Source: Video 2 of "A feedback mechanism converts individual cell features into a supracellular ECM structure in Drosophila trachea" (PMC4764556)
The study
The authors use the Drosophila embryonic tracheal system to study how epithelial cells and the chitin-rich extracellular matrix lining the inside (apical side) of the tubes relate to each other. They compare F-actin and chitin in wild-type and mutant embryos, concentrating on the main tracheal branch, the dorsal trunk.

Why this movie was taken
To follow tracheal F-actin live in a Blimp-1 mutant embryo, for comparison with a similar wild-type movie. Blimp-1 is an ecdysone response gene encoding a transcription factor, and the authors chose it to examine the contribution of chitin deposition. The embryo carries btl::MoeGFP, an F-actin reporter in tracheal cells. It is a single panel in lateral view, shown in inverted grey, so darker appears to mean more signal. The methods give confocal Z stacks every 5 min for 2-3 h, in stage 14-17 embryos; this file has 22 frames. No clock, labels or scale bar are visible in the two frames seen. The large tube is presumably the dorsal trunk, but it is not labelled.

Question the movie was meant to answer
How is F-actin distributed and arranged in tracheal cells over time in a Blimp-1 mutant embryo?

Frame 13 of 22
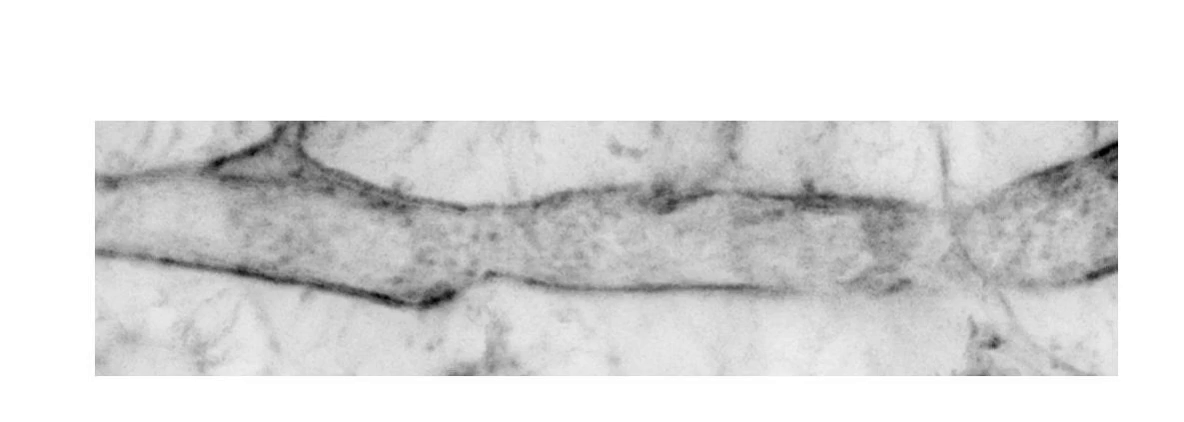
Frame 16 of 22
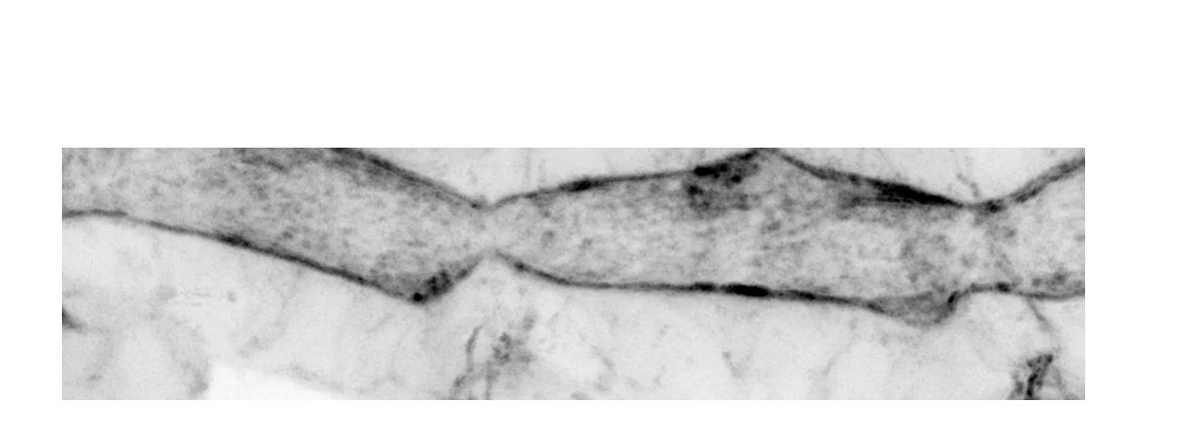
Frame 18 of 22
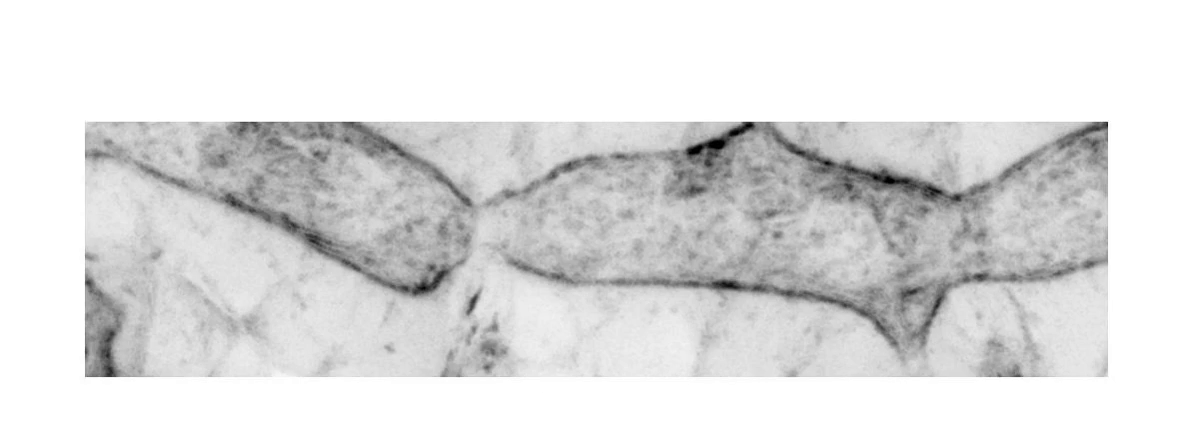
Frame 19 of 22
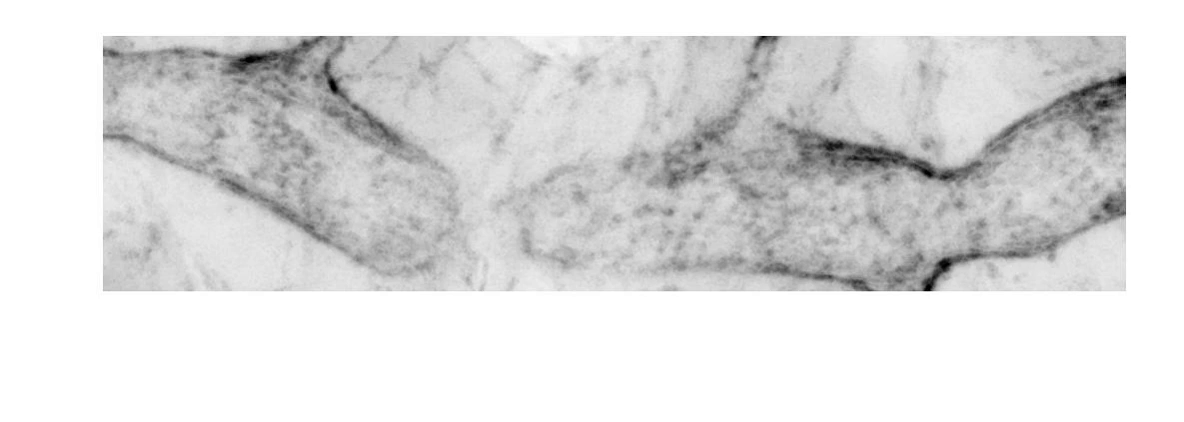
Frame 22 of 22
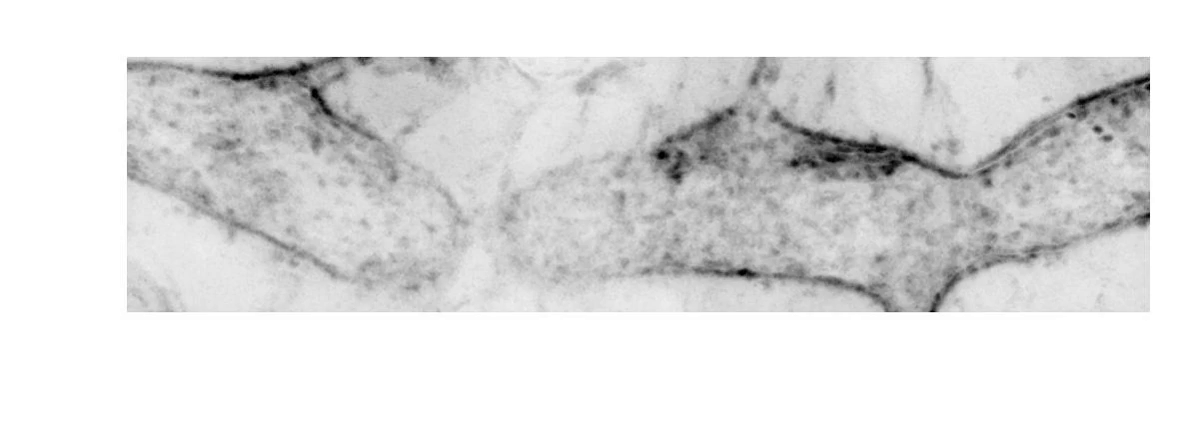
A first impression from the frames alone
One neck tightens and loses MoeGFP while its neighbours keep widening, so the trunk becomes beaded. Seen: the tube is smooth through about frame 10, a waist forms by 13-15, is sharp at 16-18, and from 19 two rounded segment ends face each other across a gap with almost no MoeGFP. The second neck stays continuous with moderate signal and in frames 12-16 has a denser band beside it, so the two junctions behave differently in one embryo. Established: disturbed chitin can leave tubes locally constricted and dilated. Inference: fusion sites may yield unequally, or resist expansion, when the matrix is abnormal. The fading margins next to the gap suggest that depth accounts for part of the final appearance, but the waist was visible while its margins were still sharp.

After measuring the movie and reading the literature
Mutant airway pinches between its swelling segments
In one fly embryo that makes too little chitin, the main airway's segments keep swelling while one of the two joints in view first widens and then shrinks to a narrow waist, which none of four joints measured in two normal embryos did.

The tests that would settle this cannot be run: there are no Z slices, no fusion-cell marker and no second Blimp-1 movie. Everything below is one embryo with two joints in view.

The insect trachea is built from segments joined end to end by small fusion cells, and chitin in the lumen helps keep its calibre even. The first reader saw one joint of a chitin-poor Blimp-1 trunk tighten and lose MoeGFP while the segments widened.

The tightening is there at 1 of 2 joints. Neck 1 widens from about 47 to 70 px by frame 12 and falls to 46-48 px at frames 15-16, while segments go from about 60 to over 100 px; jittered repeats agree. Neck 2 stalls near 75-83 px, with one lower reading of 66, but does not pinch.

Focus is the serious rival. When neck 2 blurs at frames 11-13 its apparent width drops from 81 to 54-60 px and then recovers, so blur can fake a third of the effect size or more. Neck 1 at frames 15-16 differs: its walls are as strong as at frame 12, when it was wide. From frame 17 they fade, so later narrowing and the final gap are not safe evidence.

The loss of MoeGFP is not supported. Neck signal relative to the segments shows no steady fall over frames 13-18 in either of two samplings. Fixed Blimp-1 tissue keeps phalloidin at the neck, and the authors' legend says rings do form at fusion points.

Controls: 0 of 4 joints in two wild-type movies pinch, although two were not followed to the end. In the kkv movie 1 of 2 joints pinches, with abundant F-actin; the other stays at 36-42 px. Joints therefore behave unequally there too.

Passive kinking is unlikely: neck 1 bends only 5-10 degrees while it pinches, less than neck 2. Active contraction remains untested.

The economical account is known biology: without proper chitin, segments balloon and fusion joints do not. The source pictures this shape in Figs 4, 7, 8 and 10 without discussing it in the passages read. The nearest paper opened, PMC4305360, describes dilations and constrictions in kkv and exp reb mutants. What is left as new is the widening-then-shrinking course at one joint.

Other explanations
1. Depth artefact for the waist: the neck leaves the imaged slices. FOR: neck 2 loses 30% of apparent width when defocused; neck 1 walls fade at f17-18; Fig 4F, a single section, shows a blurred pale neck. AGAINST: neck 1 walls at f15-16 are as strong as at f12. About 20% for f12-16; about 85% for the final gap.
2. Active contraction of a fusion-cell actin ring. FOR: width shrinks after growing; the Video 2 legend says rings form at fusion points; strong F-actin at the pinched kkv joint. AGAINST: no rise in neck MoeGFP during narrowing (in a check it is highest at f13, before the pinch). About 20%, untested.
3. Passive kink. FOR: the segments become angled by f18. AGAINST: bend at neck 1 is only 5-10 degrees during f12-17 (17 at f18), less than the 14-24 degrees at neck 2, which does not pinch. About 10%; my earlier higher figure was not supported by this test.
4. Normal transient narrowing. AGAINST: 0 of 4 wild-type joints; one dips 70 to 65 px before widening. Under 5%.
5. Separation of the trunk. AGAINST: continuous through f18; fixed mutants are continuous. Under 5%.

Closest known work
PMC4305360 (nearest; passages opened): exp reb and kkv mutants, which lack tracheal chitin, have a cystic dorsal trunk with many dilations and constrictions. Same: beaded trunk from missing chitin. Differs: other genes; no joint-by-joint time course in the passages read.
PMC3691276 (passages opened): states that chitin mutants have locally constricted and dilated tubes.
PMC2276865 (passages opened): cites kkv and knk as cystic, over-long tubes.
PMC10597583 (passages opened): cites Hannezo et al. 2015 for kkv dilation and 'pearling'.
PMC4764556 (source): pictures the waisted Blimp-1 trunk.
Left as new: only the widen-then-shrink course at one joint beside a joint that merely stalls. Tonning et al. 2005 and Ng et al. 2006 are cited but were not opened, and could contain it.

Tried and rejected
Threshold segmentation of the tube failed and was replaced by guided edge tracing. Signal in the gap at f19-22 gave meaningless ratios. Passive kinking was tested by bend angle and lost support. Early right-joint widths in kkv (38 and 57 px at f1, 3) were sampled left of the final neck and are not used as a time course. The claim that both kkv joints or both Blimp-1 necks pinch is rejected. Literature searches cover titles and abstracts only.

